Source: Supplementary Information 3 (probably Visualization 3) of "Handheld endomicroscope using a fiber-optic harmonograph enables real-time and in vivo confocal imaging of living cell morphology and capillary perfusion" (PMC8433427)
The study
The authors build a thin contact probe in which a single optical fibre vibrates at about 1 kHz on two axes, scanning a laser in a Lissajous pattern, and test it on cells, excised mouse organs and living mice.

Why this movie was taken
It is one of the in vivo tests. The bladder of an anaesthetised mouse (strain not stated for this clip) was exposed surgically and the probe held against its outer wall, imaging blood vessels in the submucosa about 3 min after intravenous indocyanine green (ICG; 200 µL, 5 mg/mL). Single greyscale panel: bright is ICG fluorescence (785 nm excitation, 1 mW); ICG binds plasma proteins in blood. 256 × 256 pixels; the system's stated field is 350 × 350 µm at 20 Vpp drive, not confirmed for this clip. The scanner's full-frame rate is 10 Hz; the clip's real timing is not stated. No clock or scale bar.

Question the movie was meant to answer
What can the probe resolve of the vessels and their contents in a living animal, and how does the signal behave over time?

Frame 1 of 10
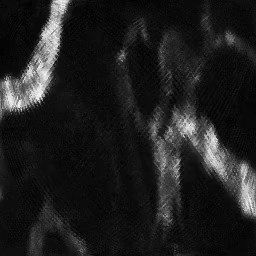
The bladder wall is fed by arterioles that branch into capillaries and drain through venules, supplying muscle and mucosa while the organ stretches and empties. In this mouse, ICG has bound plasma proteins, chiefly albumin and lipoproteins in other work, so the signal marks plasma inside the lumen rather than vessel walls or blood cells. Red cells take up little dye and should appear as dark gaps, though fast ones may smear during a scan. The recording can test whether plasma stays contained, whether blood movement is resolvable, and whether the signal fades; in mouse brain, free ICG is largely cleared from vessels within 15 to 20 min (PMC12456867).

At this moment the vessels hold dye and the tissue between them is nearly dark, so there is no obvious leakage. A broad vessel bends sharply at one side, a thinner one forks below it, and on the other side a slanting wide vessel meets a second trunk at a junction joined by fainter branches. If the stated field applies, the wide vessels are 26 to 38 µm across, probably venules, and the faint ones mostly 8 to 20 µm, wide for capillaries unless blurred by defocus. Flow direction is unknown. The trunk's brighter margins and dimmer core could reflect plasma around a red-cell column. But lower down one margin separates as a thin strand across a much darker gap, which fits a second vessel alongside better. Patchy brightness may also come from vessels tilting out of the thin optical section.

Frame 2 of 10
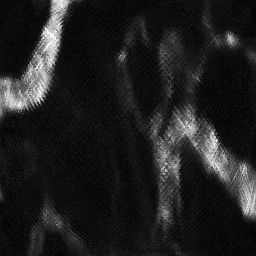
Blood is probably moving through the wide vessels while the vessels themselves hold still. The outlines and branch points stay in register, and the slanting vessel keeps its broad bright zones, but the finer plasma pattern inside is replaced and coarse bright grains appear in the trunk just below the junction. Changing mixtures of dyed plasma and undyed red cells would do this. No patch can be followed from one image to the next, so neither direction nor speed can be read, and the Lissajous scan can itself turn fast-moving contents into grain and stripes.

The thin vessels change more in brightness than in position. The spot on the right-hand arching vessel brightens by nearly half, and the apex of the separate fork below the curved vessel by about a third, while the left-hand loop's spot hardly alters. More plasma in the section at that instant would do this, as would a slight depth change. The slanting vessel's dim stretch before its far end persists, which fits a vessel tilting through the optical section. The trunk's dimmer core survives lower down but is less clear near the junction, so a steady red-cell column remains unproven. The surrounding tissue stays dark, with no visible leakage or clear fading.

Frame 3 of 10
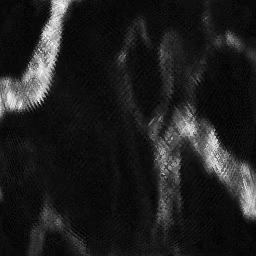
Plasma and red cells probably keep streaming through a stable vessel bed. The curved vessel shows its walls holding position while a diffuse bright region forms just upstream or downstream of the bend, a dimmer zone crosses the curve, and fine texture changes throughout. Its outer-curve side stays brighter than its inner side, which could reflect uneven red-cell distribution or simply the vessel's tilt. The comb-like outer edge also persists, so it is probably a scan effect rather than wall structure.

In the trunk, the lower bright patch weakens, but coarse grain returns just below the junction. That recurrence suggests moving blood sampled by the scan, not countable cells. The spot on the right-hand thin vessel, which had just brightened by nearly half, drops most of the way back while signal rises slightly farther along the lumen, so its contents may be shifting; the left-hand loop's spot dims as well. Direction remains unreadable, and no leakage or consistent fading appears.

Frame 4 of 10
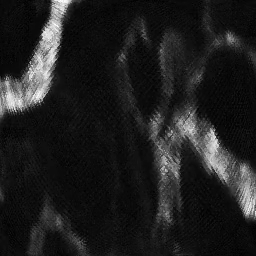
Blood probably continues to move through an unchanged vessel bed, with fixed and shifting signal again distinct. In the slanting vessel, the three broad bright zones, near the junction, midway and at the far end, return in nearly the same places while the fine texture within them is replaced. Their positions probably reflect vessel depth or tilt, with moving plasma and red cells changing the finer pattern.

The faint branches feeding the junction change more. The short branch on the trunk's side brightens by about a quarter, and plasma signal also rises along the thin link running down from the right-hand arch, as if both lumens held more plasma, or lay slightly better in focus, at this moment. The trunk's grain again stays just below the junction, now with diamond shapes and diagonal streaks that suit crossing scan paths, so grain size is no guide to cell size. Its dimmer core remains between brighter margins lower down. The right-hand thin vessel's spot is compact again, so its earlier spreading was a fluctuation, perhaps passing cells or slight focus change. Direction is still unreadable, and plasma dye shows no visible leakage or sustained fading.

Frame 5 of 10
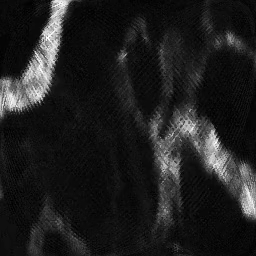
Blood probably keeps moving through the junction, where the plasma pattern changes most. The grain in the upper trunk is replaced by two bright patches side by side, while the vessel edges stay put. The small dark gap just above the patches is in the same place as in every earlier frame, so it probably marks depth or a space between overlapping vessels rather than passing red cells; brighter surroundings only make it stand out. Dyed plasma now forms a more even band from the slanting vessel into the trunk, which supports a connection between their lumens, although overlap at slightly different depths is not excluded.

The fine dark dots in the slanting vessel are unlikely to be individual red cells: they form a near-regular lattice and, if the stated field applies, are only about 2 µm wide, against roughly 6 µm for a mouse red cell. Scan sampling explains them better. That vessel's three bright zones persist again, favouring depth or tilt. The left-hand loop's spot regains its brightness, so its recent dimming was a fluctuation. The tissue stays dark, with no visible leakage or sustained fading.

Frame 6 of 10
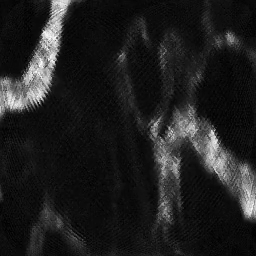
Blood probably keeps flowing through the junction, with plasma and red cells now sorted more clearly across the trunk. Two bright margins spread from just below the junction and flank a dimmer core that continues down the vessel. A red-cell column bordered by cell-poor plasma would give this pattern, as is known from other small vessels. But the lower part of this core has been present in every frame, and farther down one margin stands apart as a thin strand across a nearly dark gap. Such a fixed, off-centre division favours two vessels lying side by side or overlapping. The dark spot above the trunk's patches also stays in place, as a depth or overlap feature would.

Plasma signal rises in the bridge between the slanting vessel and the trunk, while the faint middle branch above the junction loses about a fifth along its lower half and the loop's limb beside its apex dims slightly. Different red-cell content in each lumen could do this, as could small depth differences.

In the curved vessel, the fine texture is replaced within fixed walls, while the slanting vessel's three bright zones persist. Flow direction remains unreadable, and dyed plasma shows no visible leakage or sustained fading.

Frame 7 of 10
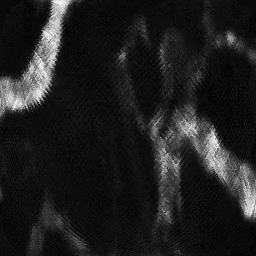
Plasma and red cells are probably still being exchanged within fixed lumens, now most visibly at the junction. The short bridge between the trunk and the slanting vessel loses about a quarter of its signal, while the slanting vessel's head stays bright and becomes streaked. More undyed red cells in the bridge would do this, as would a slight focus change, so the even band seen two frames ago is weaker evidence that the lumens connect.

Lower in the trunk, the left margin dims and the core stands out less, but just below the junction the core is as dark as before between the arms of the bright fork. The dim centre therefore stays in place while its borders change, which suits neighbouring or overlapping vessels at least as well as a red-cell column.

The right-hand thin vessel brightens beyond its fixed spot, perhaps as plasma between passing red cells, but no front can be followed. The faint middle branch and the loop's limb beside its apex both stay dim, although the loop's fixed spot does not, so a focus shift would have to act very locally. The slanting vessel's zones persist, and there is still no visible leakage or general fading.

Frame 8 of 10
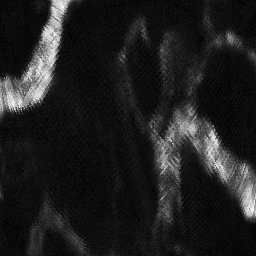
Plasma has refilled the short bridge between the slanting vessel and the trunk, probably because the mix of dyed plasma and undyed red cells there changed again. The bridge regains almost half its previous brightness and a continuous band now runs from the slanting vessel's head into the trunk, while the thin branch entering from the other side dims by about a fifth and turns grainy. The bridge's dimming last time was therefore transient and should not count much against a connection, although overlapping vessels remain possible. The opposite changes in the two branches might reflect different red-cell content in each, but one interval could be chance.

In the left-hand loop, plasma signal returns to the limb beside the apex while the fixed spot below it dims, so neighbouring parts of one thin vessel change in opposite directions. That fits shifting contents better than a uniform focus change. The middle branch stays dim.

Oblique stripes cross the curved vessel near its top and at its bend, and similar streaks cut through the trunk. The curved vessel's stripes and edge resemble those of four frames ago, so they owe at least part of their form to where the scan lines fall. The right-hand thin vessel loses about half its extra brightness, and plasma dye still shows no visible leakage or general fading.

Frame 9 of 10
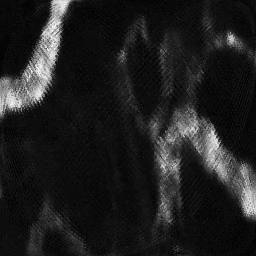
Blood probably keeps moving through fixed lumens, and the thin vessels now change more than the junction. The right-hand vessel's spot brightens by over a third, to its strongest so far, and the left-hand loop's spot partly recovers. More plasma in the section would do this, as would slight refocusing. The middle branch also regains some signal after three dim frames.

Dyed plasma still fills the bridge from the slanting vessel into the trunk, slightly less than before, while the thin branch on the other side loses its grain and brightens only a little. Three frames ago both rose together, so the trade-off in red-cell content raised last time was probably chance. The bridge staying filled is consistent with a connection, though overlap at different depths would look the same.

In the trunk, a bright patch joins the two margins below the junction, with the dim core still beneath it and the small dark pocket above clear again after partly filling in the last frame. The core's lower part has not moved, so only its top changes.

The curved vessel's coarse stripes give way to finer texture within unmoved walls, as expected if contents and scan lines meet differently each time. Direction remains unreadable, with no visible leakage or general fading.

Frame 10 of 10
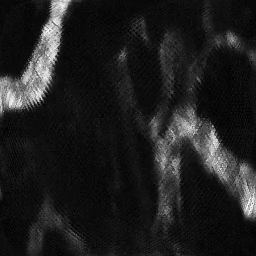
Blood probably keeps moving through fixed lumens, and the left-hand loop now changes most. Its limb between the fixed spot and the apex falls almost to the level of the surrounding tissue, while the spot itself and the short limb beyond the apex hold their brightness. A focus shift would have to be very local to spare both neighbours, so a passing group of red cells or another undyed cell is somewhat likelier. The apex itself is broken into a lattice of bright and dark scan lines, as if the dye content changed while the frame was being scanned. The same limb dimmed less deeply in frames 6 and 7 and then refilled, so the gap need not mean stopped flow.

The right-hand vessel's spot drops back to its usual level, and the middle branch is as bright as it was before its dim spell. At the junction, plasma signal concentrates where the bridge meets the slanting vessel, with a dimmer stretch just beyond. The trunk's joining patch splits into two margins again, above a dim core that has stayed in place.

Across the ten frames, plasma dye stays within the vessels with no visible leakage; vessel brightness varies by about 1% without a steady decline. With no clock, this cannot give a clearance rate, and neither flow direction nor individual cells are resolved.

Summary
The bladder wall's small vessels carry plasma and red cells through branching lumens that supply its muscle and mucosa. ICG, bound to plasma proteins, marks the plasma, while red cells should exclude most of it. With no clock, times are frame numbers only; the dye had circulated for about 3 min.

From frame 1 to 10 the curved vessel, the trunk, the slanting vessel and the thin branches kept their positions, and the wide vessels their calibre (26–38 µm if the stated field applies), with no visible constriction, dilation or bladder contraction. Within them, fine plasma texture was replaced every frame, probably because blood moved during and between scans. The slanting vessel's three bright zones persisted, so they more likely reflect depth or tilt. The trunk's dim lower core also persisted in every frame; only its top, near the junction, filled and cleared. The bridge dimmed by about a quarter in frame 7 and refilled in frame 8, the faint middle branch was dimmer in frames 6–8, and the right-hand spot brightened in frames 2 and 9. One limb of the left-hand loop dimmed in frames 6–7, recovered, and nearly vanished in frame 10.

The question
The movie answers this partly. The probe clearly resolves vessel outlines and branches, including faint vessels about 8–20 µm wide, in a living mouse. It detects changing contents best in the bridge, the thin branches and the loop, which vary more than most areas of similar brightness; the wide vessels' fine texture is mixed with scan patterns. Individual red cells, flow direction and speed are not resolved, and flow itself is inferred. No plasma pattern carries over from one frame to the next, perhaps because blood travels too far between them, though scan noise would also break the match. Another clip from the study, probably also bladder, shows bright plasma segments separated by dark gaps that change between frames in a thin vessel, so the probe can show such gaps in some vessels. Whether the junction's lumens join or overlap stays open.

Vessel brightness varies by about 1% with no steady decline, and tissue beside the vessels does not brighten, so neither fading nor leakage is detected. Free ICG largely clears from mouse brain vessels within 15–20 min (PMC12456867). If the ten frames are consecutive at 10 Hz they span about a second, too short to show such clearance; slow loss or leakage cannot be excluded.

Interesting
1. The trunk's dim core stays in place in all ten frames, lies off-centre lower down, and there opens into a nearly dark gap beside a thin strand. Two adjacent or overlapping vessels fit this better than a red-cell column with cell-poor plasma along the walls; scan doubling at the edge is another possibility. Confidence is moderate. Labelled red cells and a depth series would separate these.

2. The left-hand loop's limb nearly vanishes in frame 10 while its spot and the limb beyond the apex hold, and the apex breaks into a scan lattice. A passing group of red cells is somewhat likelier than a focus shift; a leukocyte is possible, though the vessel looks wide for one cell to plug. Confidence in the loss is high, in any cause low. Longer recording at fixed depth, with labelled red cells and leukocytes, would test it.

3. Thin vessels stay dimmer than wide ones. The fraction of a small vessel filled by red cells is lower than in the blood passing through it (PMC6721022), which should favour plasma signal, so dimness here probably reflects depth or incomplete filling of the optical section; their blurred widths agree. Less dye-carrying plasma reaching them, perhaps under probe pressure, is also possible. Confidence is moderate for the optical explanation. Depth stacks at several contact pressures would test it.

